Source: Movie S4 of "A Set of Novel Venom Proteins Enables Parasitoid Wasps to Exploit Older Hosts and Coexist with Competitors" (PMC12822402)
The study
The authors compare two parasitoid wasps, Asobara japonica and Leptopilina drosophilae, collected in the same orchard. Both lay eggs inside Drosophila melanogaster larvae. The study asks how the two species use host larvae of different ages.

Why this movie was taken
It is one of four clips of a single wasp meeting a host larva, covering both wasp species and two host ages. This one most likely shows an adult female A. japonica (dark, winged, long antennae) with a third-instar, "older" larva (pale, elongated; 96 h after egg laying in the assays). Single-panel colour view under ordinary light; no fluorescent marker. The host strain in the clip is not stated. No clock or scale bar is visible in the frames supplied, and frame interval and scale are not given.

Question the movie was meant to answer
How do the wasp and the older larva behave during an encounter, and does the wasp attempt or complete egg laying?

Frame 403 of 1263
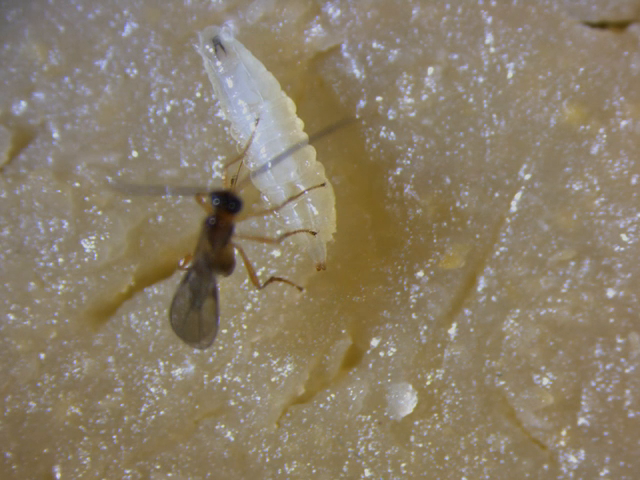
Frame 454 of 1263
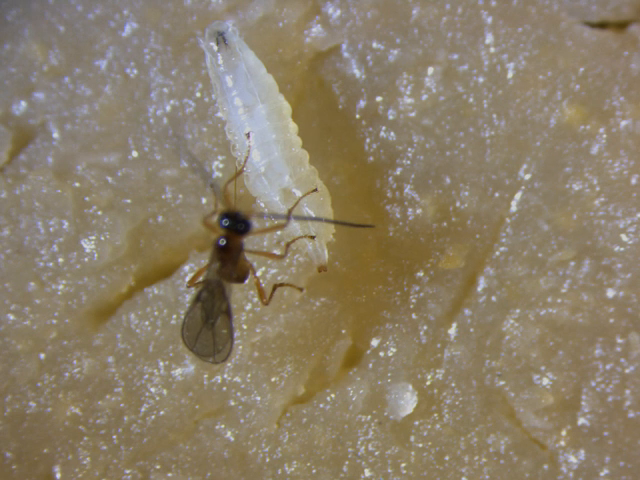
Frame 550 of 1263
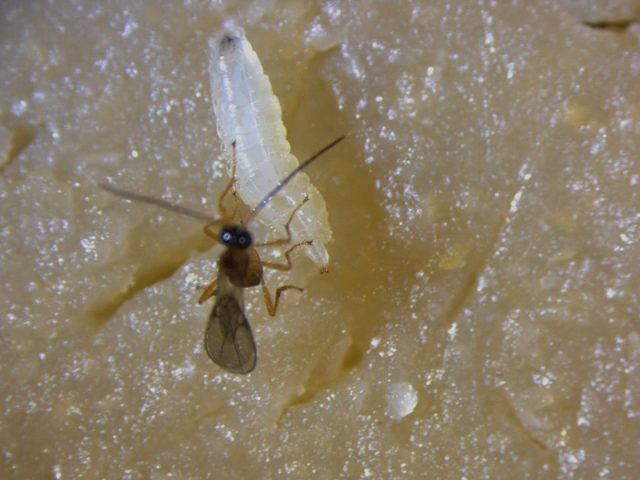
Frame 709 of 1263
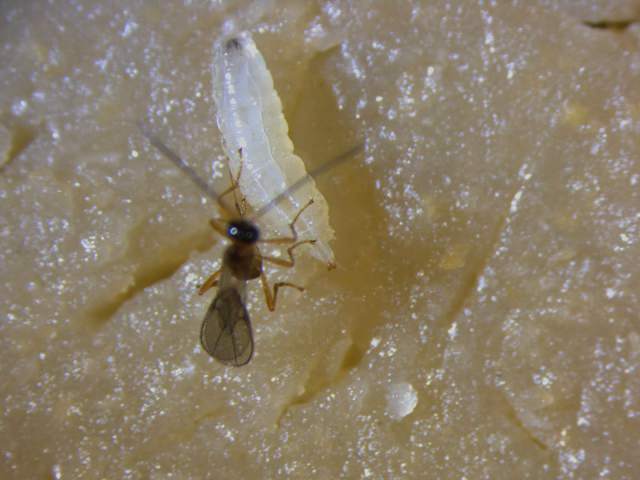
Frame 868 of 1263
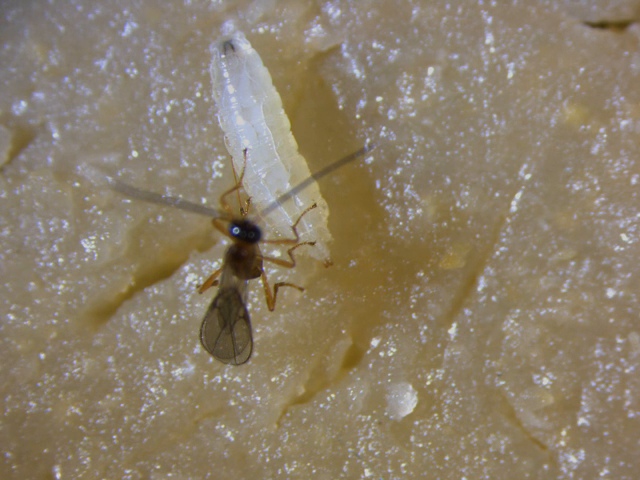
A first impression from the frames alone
The head withdraws early and the tail much later, so the two ends of the stung larva contract in separate phases. Seen: the mouthparts are extended at 289-325, draw back by 361-403, and lie inside a blunt head from about 433. The tail stays narrow and drawn out, with protruding spiracles, until about 829. It then shortens slowly and is blunt by about 1045, with little further head movement. The tail remains blunt after the shaft leaves the flank and the wasp's feet move forward (1186-1261), which argues against leg or ovipositor traction as the force maintaining it. Inference: venom or its consequences may reach head and tail muscles at different times, or flaccid loss of the head's protraction may be followed by a slow tail contracture. Changed body-fluid pressure is an alternative. A simple all-at-once flaccid paralysis would not readily explain a late, lasting tail retraction.

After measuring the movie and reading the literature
Stung larva's tail retracts long after its head
In one film of a parasitic wasp laying into an older fly larva, the larva's mouthparts draw in first, and its tail breathing tube, pushed out during the struggle, slides slowly back to its resting place much later, after the trunk has gone still.

This is one larva in one movie, and none of the paper's three other movies shows the full sequence. No test of cause was possible: there is no muscle or pressure signal, no sham puncture and no clock.

What is seen holds up. In this clip of Asobara japonica laying in a third-instar larva, the mouth hooks are out at frames 289-340 and inside a blunt head by 361-397. They move further inward until about frame 613 and then stay within 2.5 px along the body axis. The tail keeps a drawn-out breathing siphon about 20 px long until about 770. The siphon then slides back 17 px, passing 10, 50 and 90 per cent at frames 856, 922 and 1045, and stays blunt after the wasp leaves. The trunk is still to 0.15 px from 793, and the wasp's feet near the tail move no more than 0.2 px during retraction. Drift and repeated frames do not explain it.

Two measurements count against a clean two-phase story. First, a fixed-reference check showed that my earlier tracker hid head motion: the head still shifts about 3.3 px, mostly sideways, between 829 and 1009. Head settling and tail retraction therefore overlap, although head withdrawal comes first. Second, the tail was already blunt before the attack and was pushed out only in the struggle at 217-235. A larva that escaped the other wasp in Movie S3 shows the same protrusion, and a blunt tail by frame 272. The late event is the return of a normally retractile part to its resting position, so no contracture is needed. Falling muscle tone or body-fluid pressure in a stilled larva is the simplest account, but it is inference.

A lag between head withdrawal and most of the tail's travel remains, and the curve is sigmoid. Late muscle contraction or slow release from the wet food could explain this. Movie S2 speaks against a lasting head withdrawal as a general response: an A. japonica-stung younger larva drew in its hooks and put them out again, and its spiracles could not be resolved.

The source paper uses the movie only as an example of successful egg laying. Figures 1, 3 and 6 show emergence rates, discs after injection, and a model; none scores posture. A review reports flaccid temporary paralysis by a related Asobara and permanent paralysis or death from A. japonica venom. What remains new is the order of events in one animal, probably an ordinary detail of a known kind of paralysis.

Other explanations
1. Active late contraction or contracture of muscles that pull in the last segment. For: lag, acceleration near 865-910. Against: end point is the resting shape; head still settling at the same time. About 0.15.
2. Tip held by the wet food film, then released. For: small surface glints change about 20 px away at 736-793; creep then faster motion. Against: tip moved about 25 px sideways between 289 and 745, so not firmly stuck. About 0.12.
3. Leg or ovipositor traction. Tarsi and tail base move <=0.4 px during retraction; nothing re-extends on release. Ovipositor force was not measured. About 0.04.
4. Voluntary spiracle withdrawal in a still, not paralysed larva. For: normal in S3. Against: slow in frames (frame intervals unknown) and trunk still. About 0.08.
5. Drift, defocus, editing: excluded. About 0.01.

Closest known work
Nearest opened: PMC7828074, a review: A. citri, persimilis and tabida venoms cause temporary paralysis; A. persimilis flaccid within 1-2 s, recovery in about 60-90 s; A. japonica venom causes permanent paralysis or death. Same: Asobara-stung fly larva goes still. Left as new: only the order, in one larva, of head withdrawal then siphon retraction.
PMC3808285 (opened by keyword): writhing and rolling of Drosophila larvae under Leptopilina attack; fully motionless larvae excluded; no siphon retraction in passages returned.
PMC4965004 and PMC4619603 (opened by keyword): A. japonica; no host-paralysis passages returned.
PMC10088415 (abstract opening only): phased effects of jewel-wasp venom in cockroach brain; distant.
PMC13615696 (abstract opening only): muscle calcium timing in larval rolling; no sting.

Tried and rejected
Spiracle template tracking slipped and was replaced. The adaptive hook tracker understated head motion and is replaced by fixed-reference and template-free measures; my earlier statement that the rest of the body was motionless is withdrawn. Frame-difference bins show the trunk near its late level from 769 and the head falling gradually until about 1057. Drift, splice and leg traction rejected. No repeat in S1 or S2. Literature searches found no description of this sequence.

